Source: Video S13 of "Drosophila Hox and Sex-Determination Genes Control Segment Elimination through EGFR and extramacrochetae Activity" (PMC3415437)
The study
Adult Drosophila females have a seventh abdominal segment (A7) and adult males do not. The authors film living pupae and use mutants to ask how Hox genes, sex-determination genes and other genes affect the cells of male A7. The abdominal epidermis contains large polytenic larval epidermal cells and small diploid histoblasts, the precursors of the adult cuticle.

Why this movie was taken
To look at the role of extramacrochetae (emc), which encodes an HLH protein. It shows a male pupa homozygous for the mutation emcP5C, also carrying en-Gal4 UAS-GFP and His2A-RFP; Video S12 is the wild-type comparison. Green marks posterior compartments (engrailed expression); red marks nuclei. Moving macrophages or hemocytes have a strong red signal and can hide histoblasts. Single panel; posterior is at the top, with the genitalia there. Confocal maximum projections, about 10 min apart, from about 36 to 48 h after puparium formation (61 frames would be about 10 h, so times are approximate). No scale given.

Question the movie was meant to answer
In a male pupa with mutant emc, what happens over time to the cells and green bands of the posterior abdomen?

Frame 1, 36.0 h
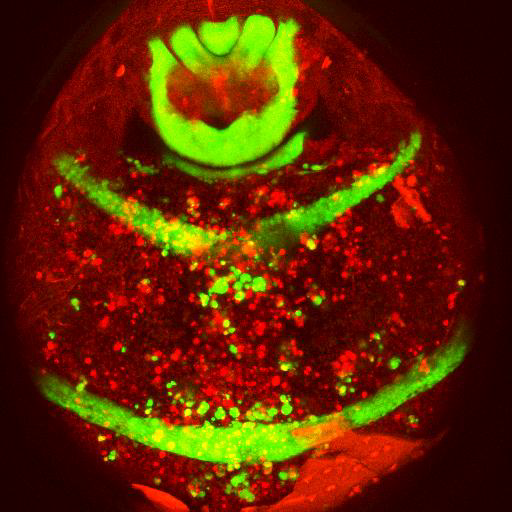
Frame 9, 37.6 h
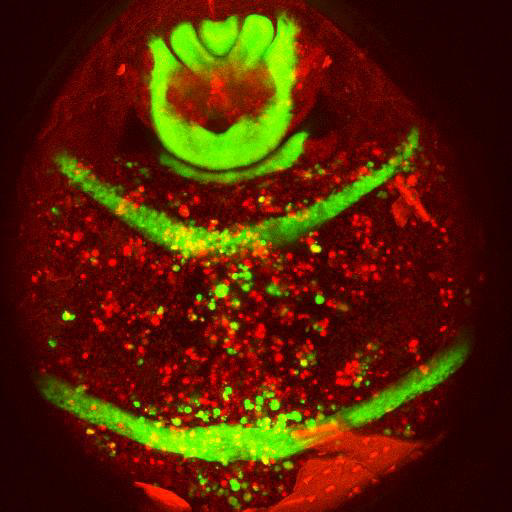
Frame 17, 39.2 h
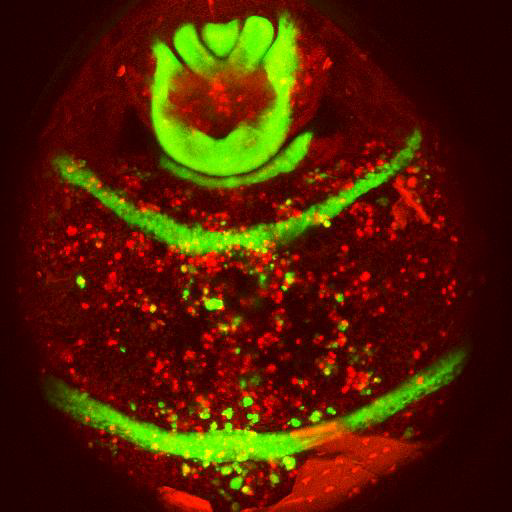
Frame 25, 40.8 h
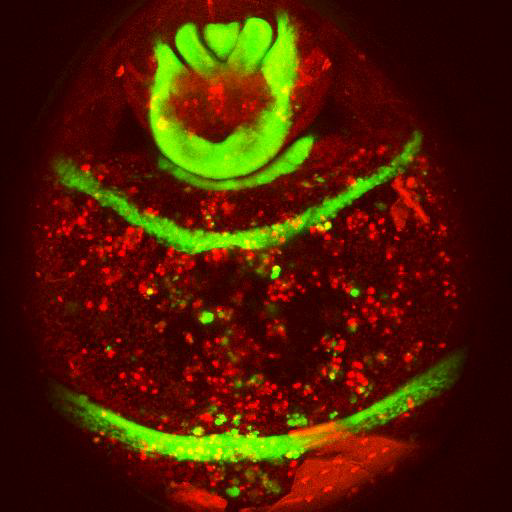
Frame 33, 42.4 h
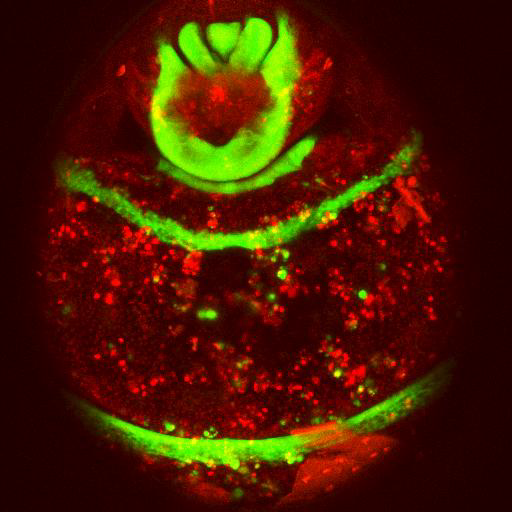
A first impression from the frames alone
A7 has no separate posterior stripe: the arc itself could be A7p, or A7p was already lost. Seen: no continuous en-GFP band lies within the strip, only a broken row of small GFP-filled specks roughly parallel to the arc on both sides at 36 to 38 h, which mostly disappears. The arc becomes more clearly separate from the genital ring with time. Established: each abdominal segment normally has an engrailed-expressing posterior compartment. Inference: either the arc is A7p and the unlabelled strip is only A7a, or A7p cells were removed first and A7a survives. These readings give different meanings to A7 persistence.

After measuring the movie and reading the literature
Retained male segment lacks a posterior green stripe
In one emc mutant fly pupa the seventh abdominal segment shows no green posterior stripe of its own; a normal male filmed earlier shows that stripe breaking up before the age at which this movie starts, and the thin green arc beside the genitals is labelled eighth segment by the authors.

Each abdominal segment normally carries a posterior stripe of engrailed cells. The first reader noticed that A7 in the emc mutant has none, and asked whether the thin arc beside the genital ring is that stripe, or whether the stripe had already gone.

What could not be tested comes first. There is one emc animal, filmed only from about 36 h, without lineage marking, so neither the timing of loss in the mutant nor the fate of its A7p cells is observed.

The missing stripe is real. In the seven frames measured, interior layers of the central strip have median green of 2-19 on a 0-255 scale, with at most 11% of columns bright in any layer. It is absent in frame 1, the brightest frame, so fading is not the cause. Specks lie beside both arc ends early; the left group almost goes, while the right shrinks but persists. One part is misdescribed: the groove between ring and arc fills at the midline, and only the right limb looks freer.

Wild-type movies identify the arc. In Video S2, the one early movie opened, an arc by the genitalia, a band of large cells and a more anterior band coexist. Figure 2A labels the latter two A7p and A6p. The A7p band breaks up, with clusters still present at frame 36, while an arc remains visible. Figure 4J's arrowhead, 'A8p cells', points to this arc in the emc movie. Work on genital rotation independently places en-GAL4 in A8p, with A8a between it and A7.

Earlier loss of A7p label is therefore the better branch, and it is ordinary in normal males: S3 and S12 near 36 h also lack a continuous band, though scattered GFP objects remain (up to 17% of columns in one S3 layer). What differs in emc is later: A6p closes on the arc in S12 (59 to 2 px at the midline) but not in the mutant (51 to 27 px). The mutant strip nevertheless halves, because the ring moves anteriorly while the A6p edge hardly moves (230 to 232). Drift was not corrected, and the S12 starting width is partly an unfused midline.

The open part is modest. A faint small-cell A7p patch also breaks up on one side of S2, but death and silencing of engrailed cannot be separated. The paper cites an A7p-to-A6a transformation from work I could not open. That the mutant's retained A7 lacks a posterior compartment was not stated in the passages read, but one animal cannot establish it. Interest is low.

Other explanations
1) Arc = A7p. For: position; a segment should have a posterior stripe. Against: S2 shows arc and A7p together (1 animal); authors' labels. About 5%. 
2) A7p histoblasts survive without en/GFP (the A7p-to-A6a transformation the source cites from its ref. 15, which I could not open, would fit). For: Figure 1A shows esg-labelled A7p nests that fuse with A7a; a faint small-cell A7p patch in S2 is present in frames 1-17 and broken up by 21-29. Against: the patch looks fragmented and not simply dimmed. About 40%, compatible with the explanation above. 
3) A7p histoblasts physically removed, leaving A7a. For: that fragmentation, seen on one side of one wild-type animal. Against: histoblasts cannot be resolved under macrophages. About 45%; not separable from 2 here. 
4) Lateral specks are the last A7p cells. Alternatives: A8p larval-cell debris (bright fragments just anterior to the arc in S2 frames 1-6) or GFP-carrying macrophages. The persistent right group fits poorly with roaming cells. Undecided. 
5) Fading or focus hides a stripe. Against: absent at frame 1 with neighbouring bands well exposed. Under 5%.

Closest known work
Nearest: PMC3415437 (source, opened): same movie; labels the arc A8p and shows wild-type A7p band loss. Left as new: only the remark, in one mutant animal, that the retained A7 has no en-GFP stripe, plus the narrowing by ring movement. 
PMC4682055 (opened at passages on A8a/A8p/A7/en): en-GAL4 marks A8p and Abd-B-GAL4 LDN marks A8a, which lies between A7 and A8p. Same: en-positive A8p next to the genitalia. It implies part of the unlabelled 'A7 strip' may be A8a. Differs: genital rotation, no emc. 
PMC10504328 (opened at passages): Engrailed also appears in anterior A8 in embryos, and an enD reporter is active in larval and pupal genital discs, so en is not a pure posterior marker in A8. Differs: spiracle and testis. 
PMC8335404 (opened; no match for A7 or engrailed). Source ref. 15 was not found by search and was not opened.

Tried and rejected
A first strip-coverage test gave coverage of 0.18-0.94 in emc and 0.89-0.99 in S12, which taken at face value would speak against an empty strip; arc/ring and A6p had leaked into the masks, so it was replaced by the straightened-layer test. The S2 control in a check did not discriminate (0.67-0.94 with or without the band) for the same reason. The first lateral speck boxes picked up the arc; corrected in a check, still noisy. Red-channel values under green pixels did not discriminate macrophages from epidermis. The trough tracker locks onto other minima in other columns and late S12; only main x=222 is used. Last frames of S2 and S3 are black or nearly so and were left out; S6 was opened but not analysed beyond frame statistics.

